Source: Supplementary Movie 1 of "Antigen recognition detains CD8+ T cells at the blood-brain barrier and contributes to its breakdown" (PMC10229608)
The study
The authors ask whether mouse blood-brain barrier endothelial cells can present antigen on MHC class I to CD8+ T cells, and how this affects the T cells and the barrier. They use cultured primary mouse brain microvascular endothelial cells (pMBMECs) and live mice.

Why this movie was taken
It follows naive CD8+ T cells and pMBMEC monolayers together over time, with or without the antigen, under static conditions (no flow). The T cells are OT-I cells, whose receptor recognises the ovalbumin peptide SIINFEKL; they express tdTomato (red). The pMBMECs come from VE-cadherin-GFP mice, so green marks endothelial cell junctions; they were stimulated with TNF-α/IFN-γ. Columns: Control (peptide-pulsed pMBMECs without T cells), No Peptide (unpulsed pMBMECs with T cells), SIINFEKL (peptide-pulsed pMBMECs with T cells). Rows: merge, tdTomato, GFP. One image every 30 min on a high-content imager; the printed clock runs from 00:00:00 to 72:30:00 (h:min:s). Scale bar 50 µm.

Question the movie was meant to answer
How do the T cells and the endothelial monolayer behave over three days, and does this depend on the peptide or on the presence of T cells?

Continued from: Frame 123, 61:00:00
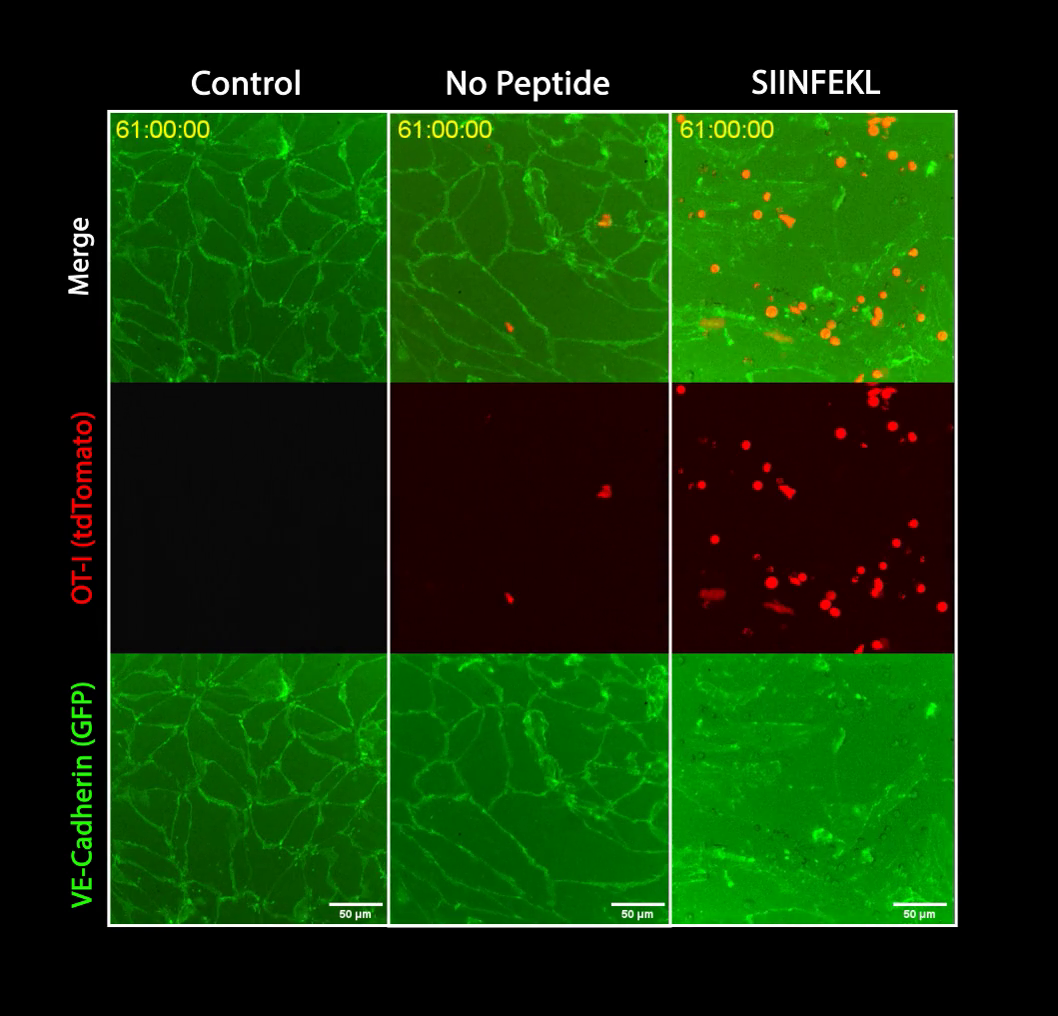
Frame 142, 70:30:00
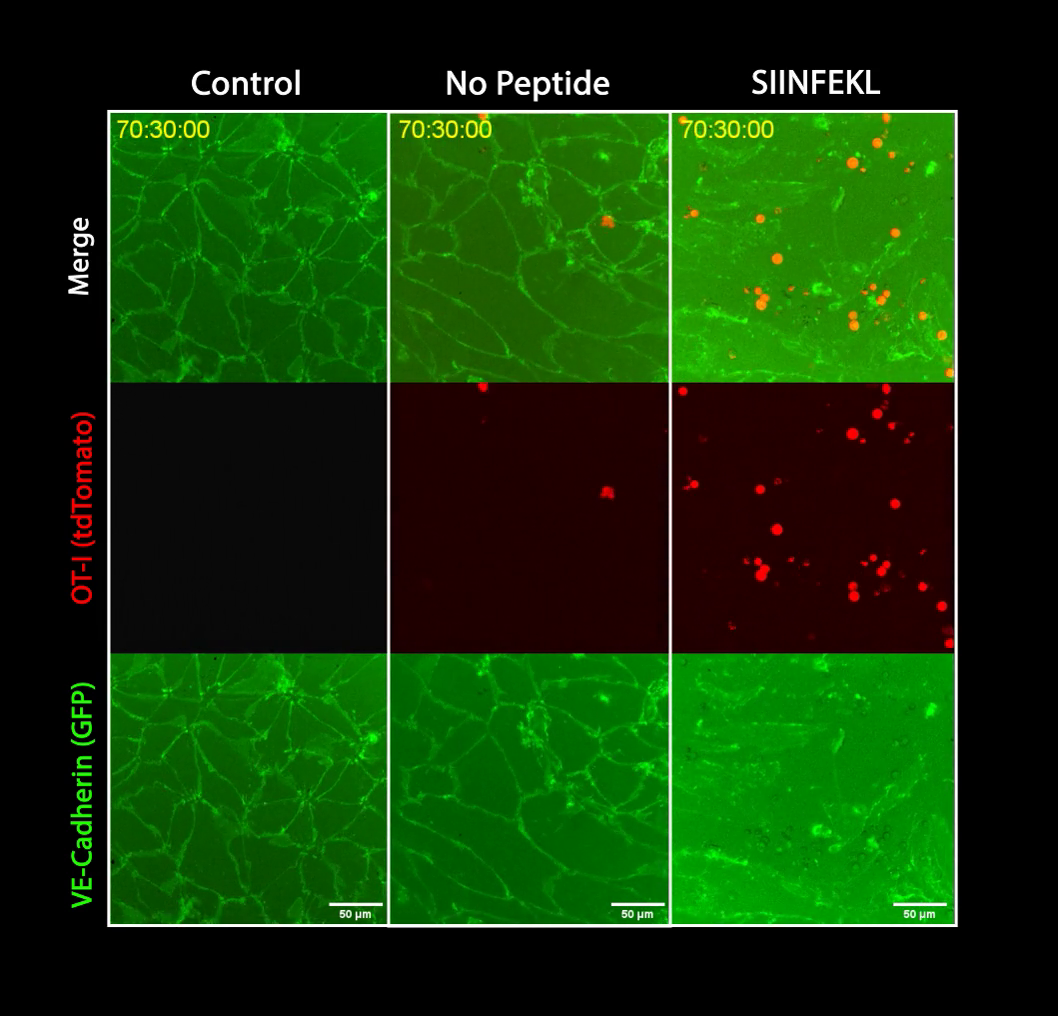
The OT-I population on the peptide-bearing endothelium is shrinking, and its mobile members are becoming rare. Intact cells fall from about 30 to about 20. Stretched or broad T cells still move among their neighbours at 62:30–68:30; at 69:00–70:30 only a few irregular ones remain, near the field's lower right edge and, briefly at 70:00, among the round cells. Most survivors are round and change place little, and about ten hold their position throughout: a blast-sized cell in the upper right has been fixed since about 64:00, and the one in the lower middle shifts only slowly. Small tdTomato-bright fragments remain common, so death probably contributes, perhaps through limited survival cytokines, with detachment or migration away as alternatives. Some stationary round cells may themselves be dying, so late immobility need not mean antigen-driven arrest.

VE-cadherin stays fragmented there, with old GFP-bright masses in place, so the barrier shows no visible repair. Without peptide, the spindle-shaped cell is gone by 62:30; a visitor passes the dim cell at 64:30–65:00, and a bright cell appears by 70:30. A compact, round GFP-bright spot appears in the T-cell-free Control at 69:30, and No Peptide still has its older one, so an isolated spot does not prove killing; both networks remain continuous.

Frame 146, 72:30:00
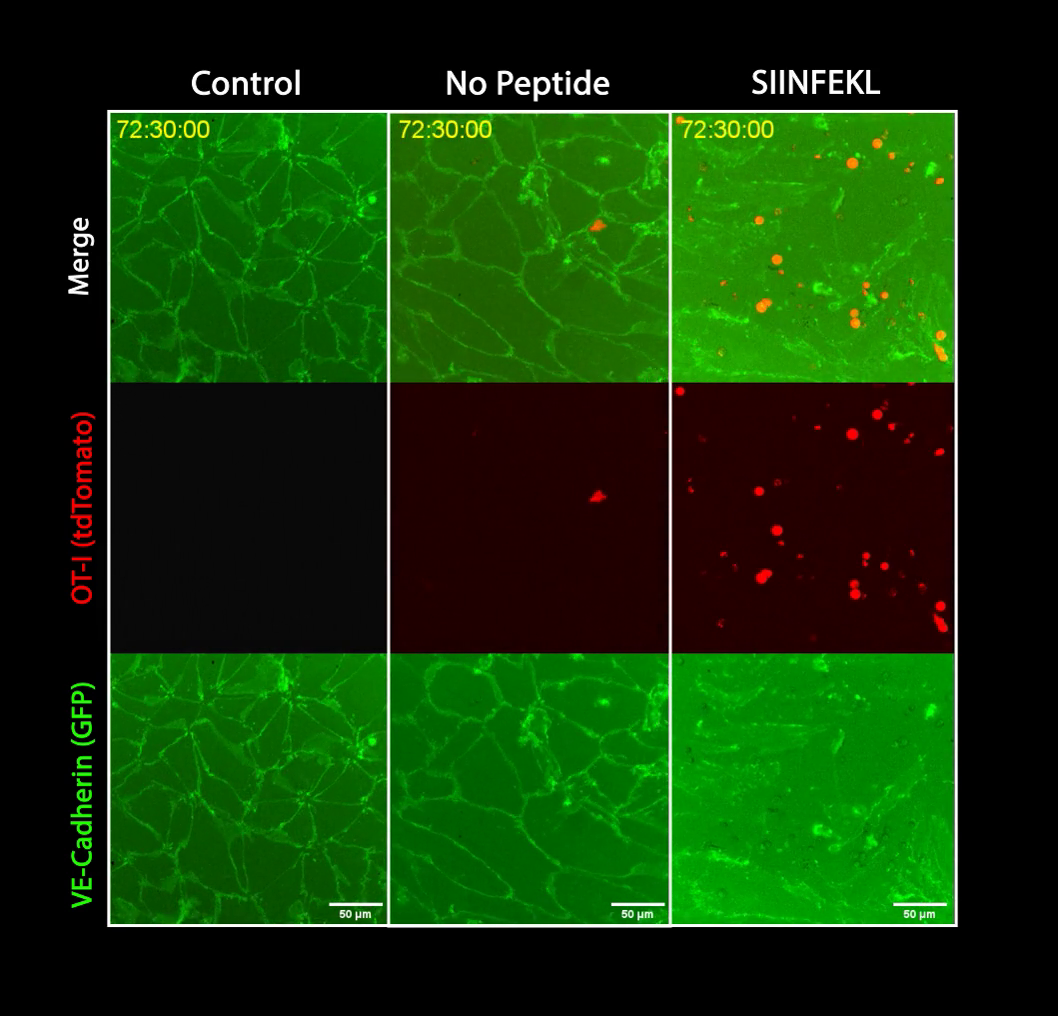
Some OT-I cells on the peptide-bearing endothelium are still motile at the end. Near the right edge of the field, T cells enter from below, an irregular, stretched one appears at 72:00, and by 72:30 elongated cells press against a round neighbour that has stayed put.

The loss continues, with intact cells falling from about 20 to about 15. An isolated round cell is gone by 71:30, and another on the opposite side by 72:30, with tdTomato-positive fragments remaining near its place. Both had held still for hours, so lasting arrest does not protect a cell from loss. Death probably contributes, but detachment or departure would look similar. The blast-sized cells in the upper right and lower middle barely shift.

Without peptide, the dim T cell stretches and shifts about 15 µm at 72:00, then returns, so it is still motile; the bright visitor has left by 71:30.

VE-cadherin stays fragmented with SIINFEKL, while both comparison networks remain continuous. Over three days, then, peptide went with stronger retention, activation-like growth and junctional damage, without visible net T-cell expansion; killing remains inferred.

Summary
Cytokine-stimulated brain endothelial cells, joined by VE-cadherin junctions, probably display SIINFEKL on H-2Kb and hold OT-I cells through receptor-strengthened adhesion. By 00:30 T cells with peptide mostly stayed near their positions; without peptide they redistributed. At 11:00 just over 50 remained with peptide and about 13 without; by 38:00 bright cells without peptide had gone, apart from later visitors. Peptide-exposed cells broadened slightly within hours, a larger minority appeared by 19:00–24:00, and some round cells reached 11–14 µm by 38:00–50:30. This suggests activation, but numbers never visibly expanded. The cells were confined at first, most mobile at about 24:00–41:00, then increasingly arrested. They fell to about 15 intact cells by 72:30 amid tdTomato-positive fragments, probably partly through death; one faded to an empty-looking ring at 46:30–48:30.

The presenting endothelium changed later. VE-cadherin-GFP-bright masses formed at 12:00–13:00, 17:00 and 33:00–37:00, as borders fragmented. T cells clustered on the two masses that formed at 35:00 and 37:00. Borders stayed fragmented to 72:30, while the comparison networks remodelled but remained continuous. Killing by perforin and granzymes is a likely but unmeasured cause of the later failures.

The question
The movie answers partly. Retention clearly differs with peptide in these fields (06:00, 14:30, 50:30), and cell growth (24:00–50:30) suggests activation. Progressive junctional loss appears only where peptide and T cells are combined (24:00, 50:30, 72:30): the Control argues against peptide alone, and No Peptide against T cells alone. Isolated compact GFP spots also arise in both comparison monolayers, so the loss of borders is stronger evidence than any one mass. However, the unpulsed monolayer soon lost most T cells, so recognition and the amount of contact are not separated. One field per condition, an initially different SIINFEKL monolayer and high GFP background also limit the junction result. Activation, division, killing and barrier leak are not measured.

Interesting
First, endothelial failure was episodic and its link to T cells changed. The masses of 12:00 and 17:00 formed without a T-cell crowd, before naive cells, which lack granzyme B (PMC3695958), had long to arm; those of 35:00 and 37:00 formed under clustered T cells, and then the wave stopped. In this study's effector-cell recording, a pulsed endothelial cell rounds into a similar mass, but not with granzyme B-deficient T cells. Serial hits from several T cells can add up to kill a target (PMC8410835), so clustering may decide which cells fail. Fairly sure of the timing, unsure of cause, since T cells may gather on cells already dying. Test with a caspase or membrane-integrity dye imaged every few minutes, perforin-deficient OT-I cells and peptide re-pulsing.

Second, activated-looking T cells declined without visible expansion, and one of the largest round cells swelled, dimmed and vanished. Endothelial presentation may give incomplete costimulation or too little survival cytokine, and size alone may overstate activation. Fairly sure of the decline; the cause is a guess. Test with dye dilution, CD69/CD25 and death staining, added IL-2, and dendritic cells for comparison.

Third, a dim, shape-changing T cell persisted without peptide after most bright cells had left, and crawled about 85 µm in five hours. It may lie beneath the endothelium, where it is sheltered from detachment. Low confidence, since focus and continuous identity are uncertain. Test with confocal z-stacks and ICAM-1 or LFA-1 blockade.

